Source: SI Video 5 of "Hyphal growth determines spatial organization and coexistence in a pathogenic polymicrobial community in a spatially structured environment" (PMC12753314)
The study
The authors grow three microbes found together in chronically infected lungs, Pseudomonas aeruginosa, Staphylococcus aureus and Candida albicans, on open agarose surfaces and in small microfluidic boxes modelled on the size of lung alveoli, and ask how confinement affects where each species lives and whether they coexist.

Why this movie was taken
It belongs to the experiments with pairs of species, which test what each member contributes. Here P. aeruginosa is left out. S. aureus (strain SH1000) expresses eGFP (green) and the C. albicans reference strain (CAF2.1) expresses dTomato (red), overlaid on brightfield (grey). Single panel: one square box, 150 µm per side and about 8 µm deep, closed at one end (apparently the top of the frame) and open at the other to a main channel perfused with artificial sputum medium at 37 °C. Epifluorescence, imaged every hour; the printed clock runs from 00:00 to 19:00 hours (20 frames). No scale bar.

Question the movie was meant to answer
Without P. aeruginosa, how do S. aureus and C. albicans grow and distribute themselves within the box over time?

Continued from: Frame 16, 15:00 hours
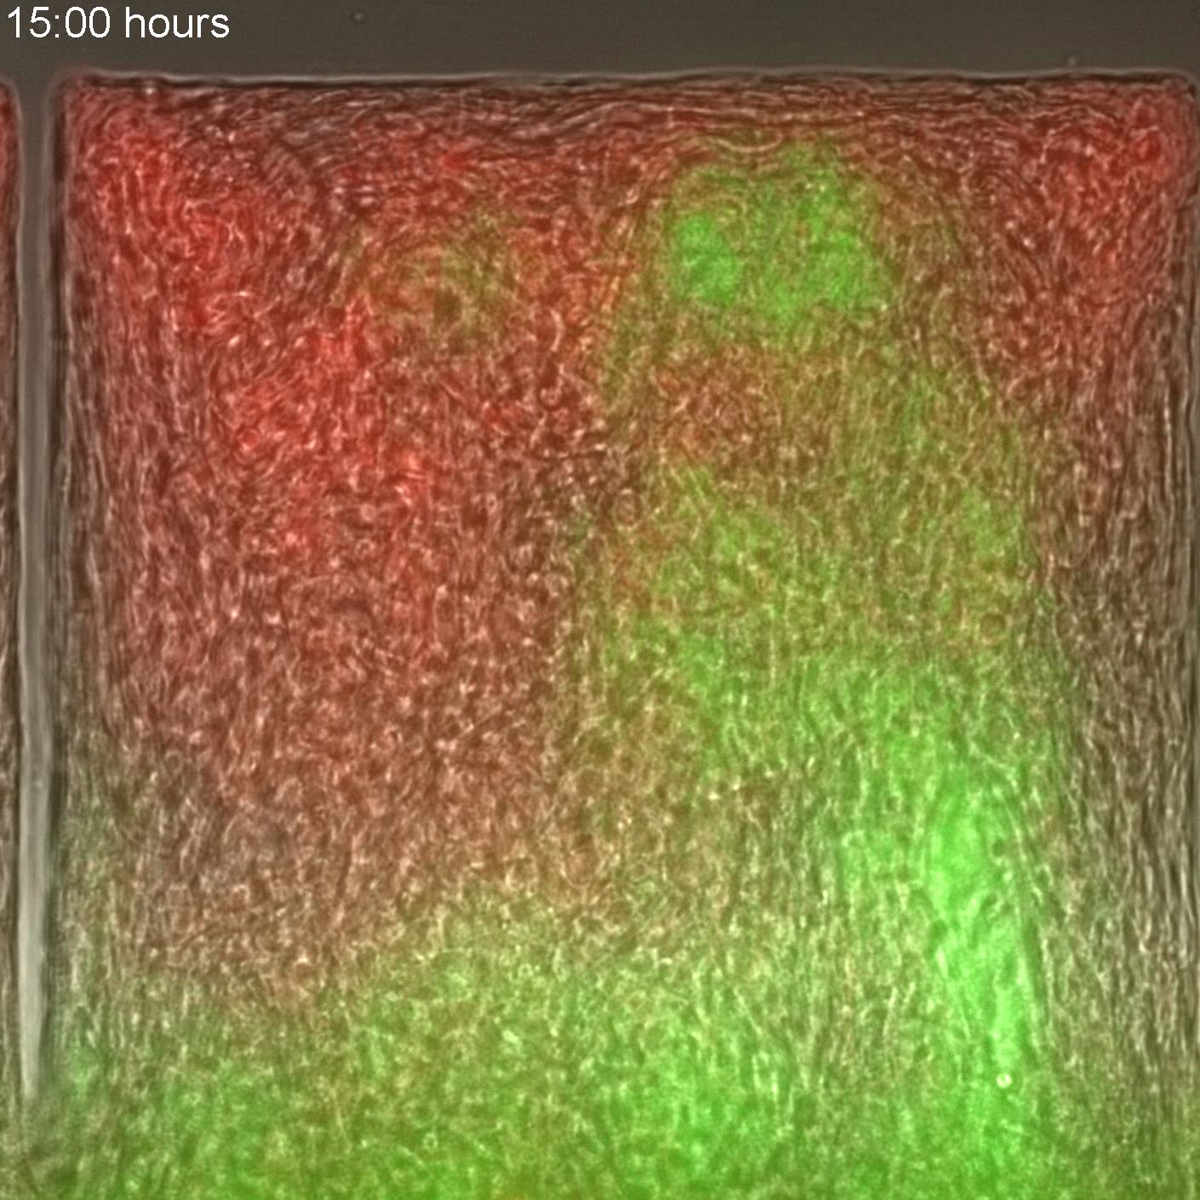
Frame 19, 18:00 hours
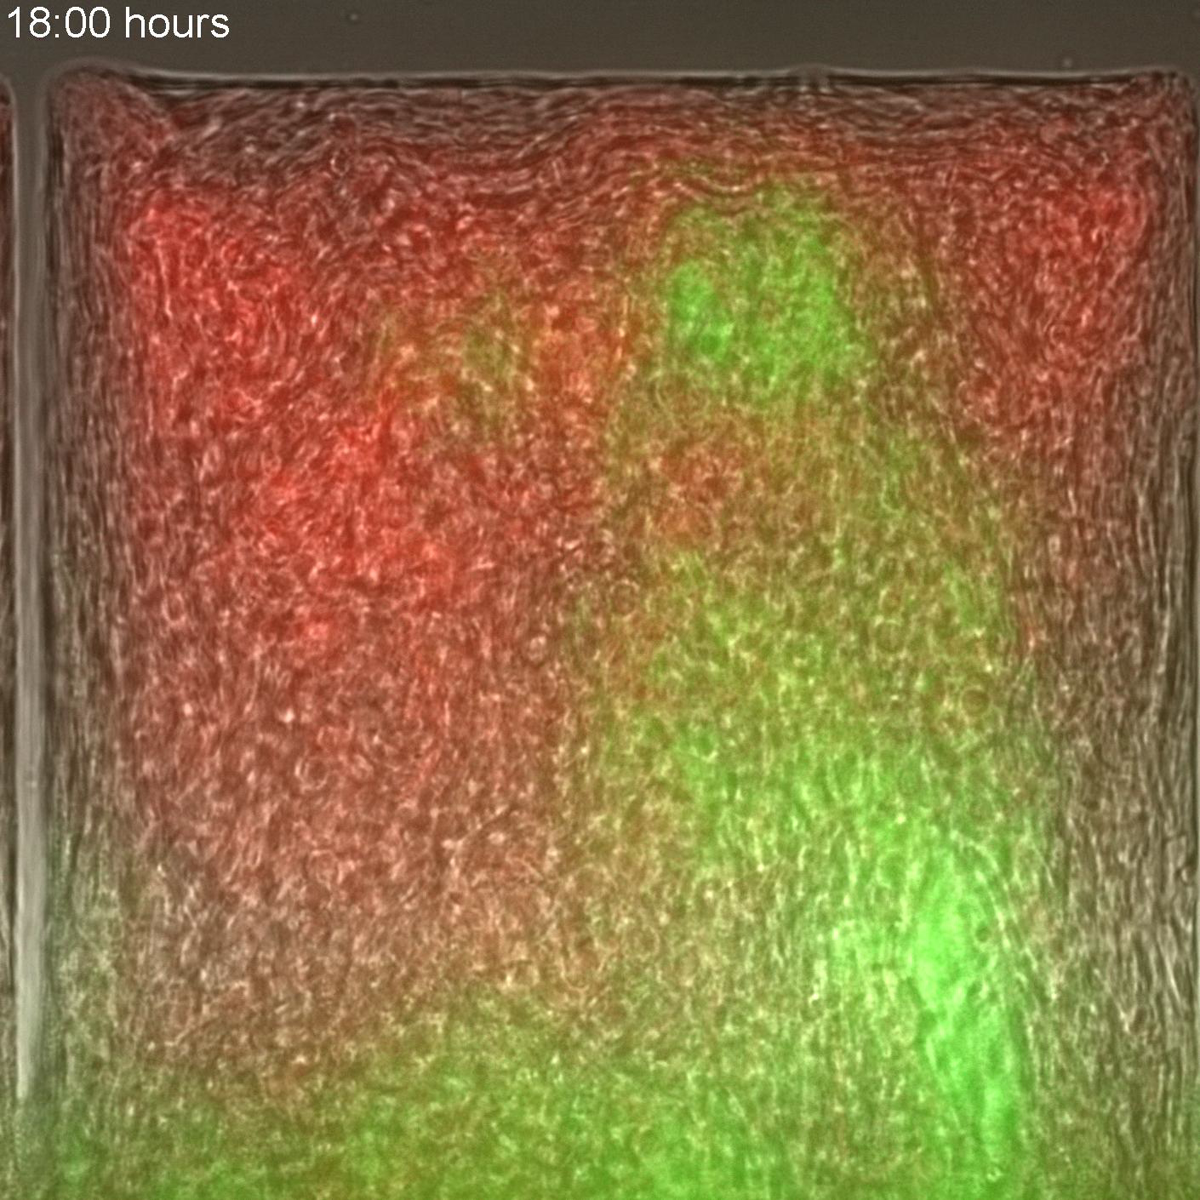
*Candida* hyphae are now probably growing in between the community and the walls, adding a new layer at the closed end that pushes everything mouthward. Wavy, wall-parallel filaments thicken there, so the weakly labelled band deepens from about 3 to 7 µm, and the brighter *Candida* in both corners and the closed-end *S. aureus* colony move steadily away by roughly 8–11 µm in 3 h. Similar hyphal bands lie along both side walls, and the two corner masses move toward each other. These filaments show weak dTomato, as the fast-growing young hyphae did at 3 h. Diluted or vacuolated cytoplasm could explain both; scarce oxygen, which the fluorophore needs to mature, is another possibility.

The *S. aureus* pocket and species border advance about 12–14 µm, roughly one and a half times the previous distance, with the flow fastest at 16–17 h. Most of that motion is already present near the closed end. Between there and the mouth the interior lengthens by only about 1% per hour while narrowing slightly more, so wall-side growth, rather than expansion of the mixed interior, appears to drive the flow.

Front *S. aureus* continues to leave the view as *Candida* territory extends behind it: the eGFP-dominated share of the box falls from about 36% to 28%. Deeper bacterial patches travel largely intact without dimming, so displacement explains the shift better than killing, and the two species still coexist.

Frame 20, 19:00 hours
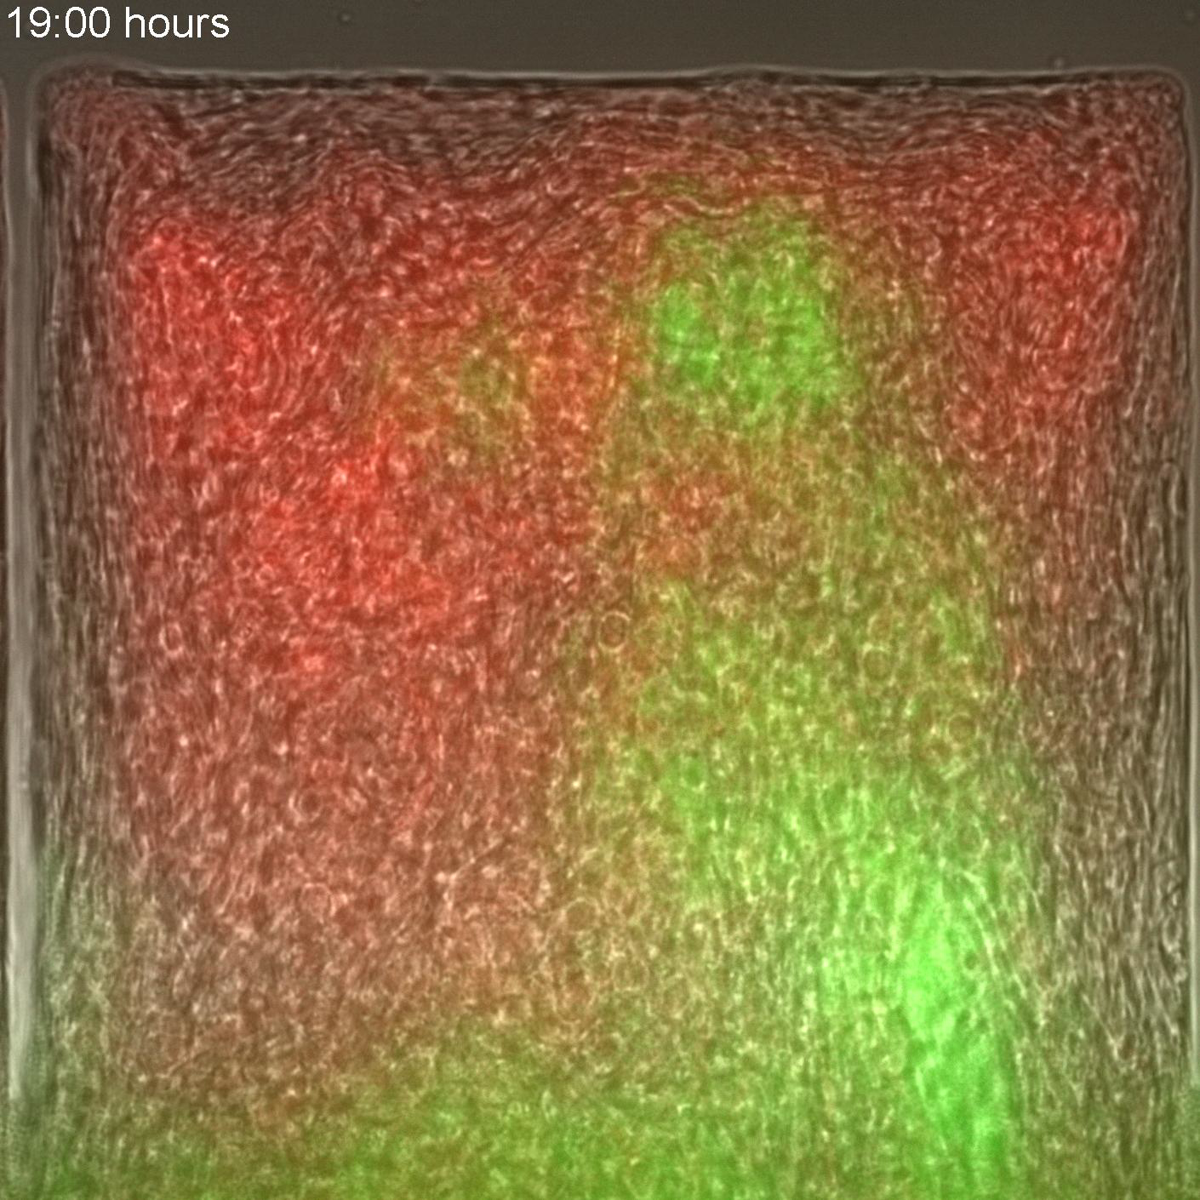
The community ends the movie still moving and still mixed, with *Candida* at the closed end probably supplying most of the push toward the mouth. In this hour the corner dTomato masses and the closed-end *S. aureus* colony move about 3–4 µm away from the end wall, as the band of wavy, weakly labelled hyphae behind them thickens from about 7 to 10 µm. A yeast-sized round body midway along moves about 4 µm, as does the bright *S. aureus* pocket, and material near the mouth about 4.5 µm. Roughly three quarters of the motion therefore already exists near the closed end, and stretching farther along adds the rest.

Both corner masses also separate slightly from the side walls (roughly 1 µm), which suggests hyphae are thickening there too; the pocket's small sideways shift is mostly frame drift.

The *S. aureus* patches keep their shapes and eGFP as they travel, so I see no sign of killing, although *S. aureus* now dominates only about a quarter of the view because its front is being carried out. *Candida* shapes the flow, while *S. aureus* persists as a deep colony, the pocket and the mouth population; longer-term coexistence remains untested.

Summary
*Candida albicans* builds a scaffold that *Staphylococcus aureus* fills, and growth then pushes the community out of the only exit. At 0 h, scattered budding yeasts dominate and cocci are barely detectable. By 3 h, *Candida* has become hyphal, with filaments growing at roughly 20 µm per hour and together spanning the box. By 6 h, eGFP-positive microcolonies have expanded in the gaps, with estimated doubling in 30–45 min. Most merge by 8 h, and by 9 h the box is packed and its walls are bulging.

Material near the mouth is already flowing out from 6 to 9 h, at first at 9–10 µm per hour. The flow slows to about 3 µm per hour by 12–13 h as the interior's areal expansion falls from about 3% per hour to almost nothing. It then speeds up to 4–5 µm per hour after 15 h, as wavy, weakly labelled hyphae thicken along the closed end and side walls, squeezing the interior and pushing it mouthward. Deeper *S. aureus* patches travel largely intact and keep their eGFP, and both species are still present at 19 h.

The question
Without *P. aeruginosa*, both species grow, fill the box and persist for 19 h as interpenetrating patches. *Candida* spans the box first (3 h) and comes to dominate the walls, corners and one half. *S. aureus* grows in the gaps (6 h), then holds the mouth, a tall pocket and a closed-end colony (9–12 h). Displacement moves this pattern mouthward, and the eGFP-dominated share of the view falls from about 39% at 13 h to 25% at 19 h as front *S. aureus* leaves.

The movie answers clearly for this box but only partly in general. It is one box with unknown founder numbers, the species overlap in projection, growth in depth is hidden, and fluorescence is not a calibrated measure of biomass. It cannot show what *P. aeruginosa* would change, or whether coexistence lasts.

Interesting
1. Late wall-side hyphae show weak dTomato, in a closed-end band about 10 µm deep by 19 h. They may be new, diluted or vacuolated growth, like the dim young hyphae at 3 h, or short of the oxygen that dTomato needs to mature. Their position is clear, but the cause is uncertain. Cell-wall and vacuole dyes, an oxygen sensor and an oxygen-independent reporter would separate these.

2. The box widens by about 3%, mostly from 8 h, and the neighbouring box comes into view as the shared wall shifts. Growing hyphae probably push the walls: *Candida* hyphae invade medical silicones (PMC4371639) and can exert pressures near 1.2 MPa (PMC5872313). In the study's other boxes, a wall also moved with *P. aeruginosa* plus hyphal *Candida*, but width stayed within about 1% once boxes were packed with *P. aeruginosa* plus *S. aureus*, with or without the *hgc1* mutant, which stayed as yeast there. My confidence is moderate, with one box per condition. Fiducial beads in the walls and *S. aureus*-only boxes would test it.

3. *S. aureus* patches keep their relative positions from about 9 h, so early landing sites and hyphal gaps may set the later map. I am fairly confident of the persistence, less so of caging. Differently labelled founders would test the first; yeast-locked and adhesin-deficient (*als3*) *Candida* would separate caging from adhesion.

